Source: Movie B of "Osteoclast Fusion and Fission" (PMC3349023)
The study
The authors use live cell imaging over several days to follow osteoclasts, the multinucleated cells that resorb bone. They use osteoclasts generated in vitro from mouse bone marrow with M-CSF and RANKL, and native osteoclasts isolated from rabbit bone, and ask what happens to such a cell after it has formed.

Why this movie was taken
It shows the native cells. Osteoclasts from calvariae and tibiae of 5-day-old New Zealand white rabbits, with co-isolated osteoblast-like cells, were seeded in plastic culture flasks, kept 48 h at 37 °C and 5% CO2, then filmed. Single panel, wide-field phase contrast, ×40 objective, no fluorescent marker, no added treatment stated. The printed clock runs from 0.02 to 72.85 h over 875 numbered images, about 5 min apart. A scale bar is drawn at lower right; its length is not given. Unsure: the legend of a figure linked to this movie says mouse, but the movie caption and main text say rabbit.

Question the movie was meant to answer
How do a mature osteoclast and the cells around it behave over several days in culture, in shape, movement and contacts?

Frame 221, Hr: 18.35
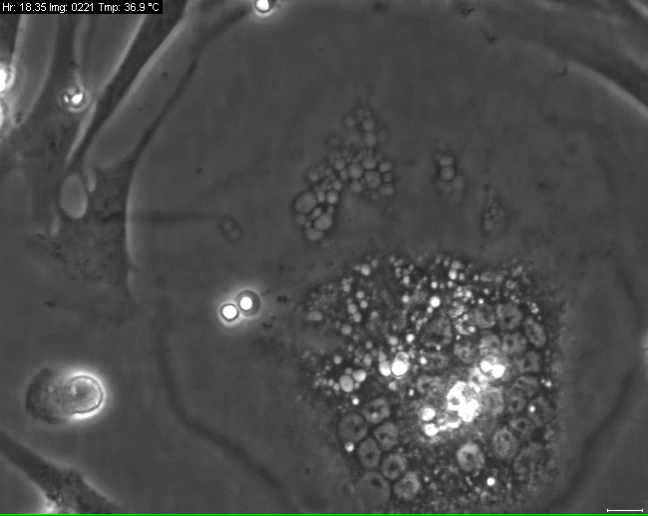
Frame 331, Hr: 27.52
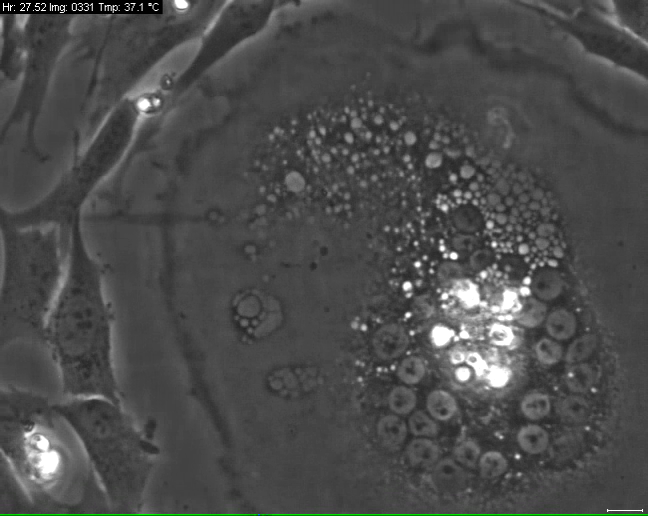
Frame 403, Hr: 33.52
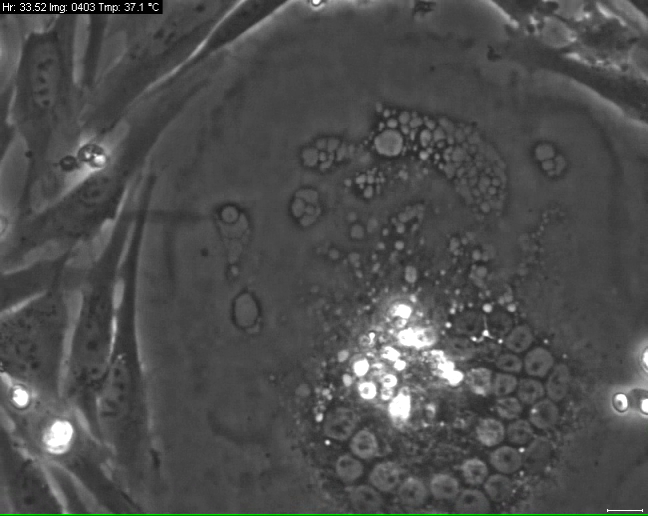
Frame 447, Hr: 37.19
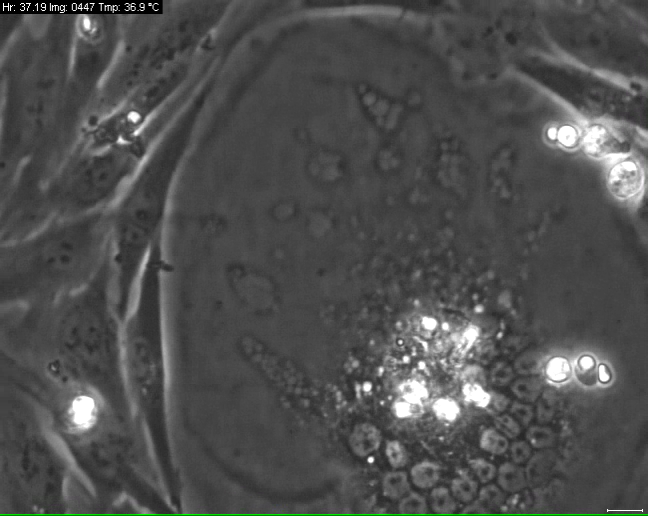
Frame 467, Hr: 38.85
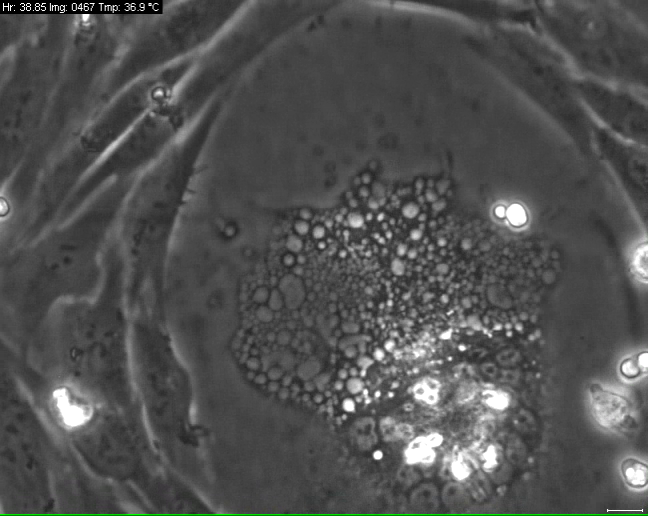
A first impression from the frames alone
Whole-cell vacuolation recurs about every four hours, reverses, and may be rhythmic. Seen: the osteoclast fills with clear vacuoles and empties again several times, with peaks noted near 19, 27.3, 31.0, 34.8 and 38.8 h; the last four are 3.7-4 h apart. The 19 to 27.3 h gap is about two such intervals, and a small skirt vacuole cluster is present near 22.85 h (frame 275), so a weak cycle may have been nearly skipped. Nuclei stay clear and the cell stays spread, which argues against simple dying. Known: osteoclasts have a large, acid-secreting endosome-lysosome system with heavy membrane traffic. Inference: a slow relaxation cycle (membrane or fluid uptake, swelling and fusion, then discharge) could run without bone to resorb, perhaps as an idle form of the resorption cycle. Stress from light or culture is the main alternative. One cell and four regular peaks cannot establish a rhythm.

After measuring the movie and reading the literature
Bone-resorbing cell fills with bubbles, clears, repeatedly
In one filmed rabbit osteoclast, four waves of clear bubbles filled much of the cell's thin skirt and mostly cleared again over about a day, while a fifth cleared only by half; the timing is too irregular and too brief to call a rhythm, and what the bubbles are was not tested.

What is missing comes first. This is one cell, with no fluid tracer, acid dye, thickness measurement, light-dose control or second native osteoclast, so cause and mechanism are untested. The rhythm could be tested, and the test went against it.

What is seen is solid. A rabbit osteoclast on plastic spreads as a broad, thin skirt around a granular, nucleus-rich centre. From about 18 h its skirt and centre fill with clear round vacuoles in five waves. Four of five clear by 67-92 %; the fifth, near 39 h, clears only by half. Peaks in a sector tracking the cell centre lie at 19.3, 27.0, 30.8, 34.3 and 39.0 h by two measures. In the wave viewed most closely, granules enlarge into discrete vacuoles within 1.7 h and then fade. Blob number and area over the whole cell rise and fall too, so vacuoles are not merely sliding into the measured sector. Neighbouring osteoblast-like cells barely follow the waves.

Several measurements count against a simple swelling story. Mean blob scale does not rise at the peaks, and the bright saturated fraction does, as a thickening cell might give. The first wave includes nuclei moving into the sector, and vacuole islands remain in later troughs. Emptying is therefore partial, and thickness change remains a serious rival.

The rhythm is not supported. Peak gaps are 7.7, 3.8, 3.5 and 4.7 h, and by whole-cell area 8.8, 3.5, 4.0 and 6.7 h. At 23 h, the proposed weak beat, vacuole density is at its floor. The 18-48 h trace has no significant period against red noise; a 3.8 h component is nominally significant only in windows chosen afterwards. Later the cell stays mostly vacuolated.

The best reading is recurrent, largely reversible vacuolation of a living cell, probably of endocytic compartments, perhaps triggered by culture or light stress or debris load. An idle resorption cycle is speculation.

The two other movies cannot test it. The source text, read in full, never mentions vacuoles; Fig. 4 shows a vacuolated-looking osteoclast unremarked, and Figs 5 and 7 show none of this. Reversible vacuolation is a known kind, usually induced (PMC5342458; PMC11581322), and osteoclasts on bone behave episodically (PMC5482982). What is left as new is several waves in one osteoclast without an added inducer. Multifield imaging was used, so unpublished neighbouring fields could test it.

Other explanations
1. Culture or light stress, ageing or slow degeneration with partial recoveries, as trigger (about 45 %; compatible with the best explanation). For: waves begin after 18 h of filming, bright inclusions gather from about 9 h, vacuolation becomes sustained after 38 h. Against: 4 of 5 waves clear mostly and nuclei stay visible. No low-dose control; untested.
2. Load from engulfed dead cells or debris, as trigger (about 25 %). For: bright cells touch the osteoclast and bright bodies gather centrally; bright fraction rises with the waves. Against: bright bodies remain while vacuoles clear. Engulfment was not matched to waves; untested.
3. Thickness or contrast change, with vacuoles gathering and spreading (about 30 % as the main cause, raised after). For: islands move to the centre, islands persist in troughs, the 19 h wave includes nuclear movement, mean blob scale does not rise, bright fraction rises. Against: visible growth at frames 311-321 with nuclei sharp, and whole-cell blob area rises, so in-plane gathering alone does not explain it. Thickness cannot be measured here.
4. Focus, temperature or compression artefact (<3 %). Few defocused frames. Hand-read stamps, a sample, are 36.7-37.2 C across the waves, with one 36.1 C at frame 507 after the peaks; a full temperature trace was not obtained. The regular 2.7 h sharpness dip, probably codec key-frames, does not match.
5. True oscillator or idle resorption cycle (about 7 %). Tests above came out against or inconclusive; no resorption, actin or acid marker.

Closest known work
Nearest opened: PMC5342458 (passages), a review separating transient reversible from irreversible vacuolization, often osmotic swelling of acidic organelles, and noting that vacuolization can be spontaneous. Same: reversible vacuolation as a kind. Differs: transient form described as lasting only while an inducer is present. Left as new: several waves in one osteoclast without an added inducer.
PMC11581322 (passages opened): virus-load-induced transient vacuolization in kidney cells, attributed to an overloaded endocytic pathway, nearly gone by 48 h. It also has early and late waves, so two waves are known there; it differs in inducer, cell type and in not following repeated fill-and-clear in one cell.
PMC5482982 (passages opened): osteoclasts on bone alternate pit resorption and migration; pit events 2-32 h, median 9 h in one experiment and 14-22 h in others. Same: episodic osteoclasts. Differs: no vacuole waves in the passages read.
Abstract only: PMC7948989 (macropinocytic vacuoles in senescent cells), PMC10803372 (rapid reversible drug-induced vacuolation), PMC10135754 (lysosome distribution in LRRK1-deficient osteoclasts).
Ten searches found no report of recurrent reversible vacuolation in an osteoclast; older and closed-access osteoclast work was not reachable.

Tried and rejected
Fixed-region texture: contaminated by moving nuclei and osteoblasts, replaced by a tracking sector. Automatic temperature reading: misread 36.8-36.9 as 37.8-37.9, discarded with its correlations; exact-pattern clustering failed too (161 patterns), so sampled stamps were read by eye. Pure in-plane redistribution: rejected by whole-cell blob area, but thickness change was not. Vacuole size as proof of swelling: came out against. Skipped beat at 23 h: not supported. A 4 h period: not significant for 18-48 h. Movies A and C as repeats: unsuitable.

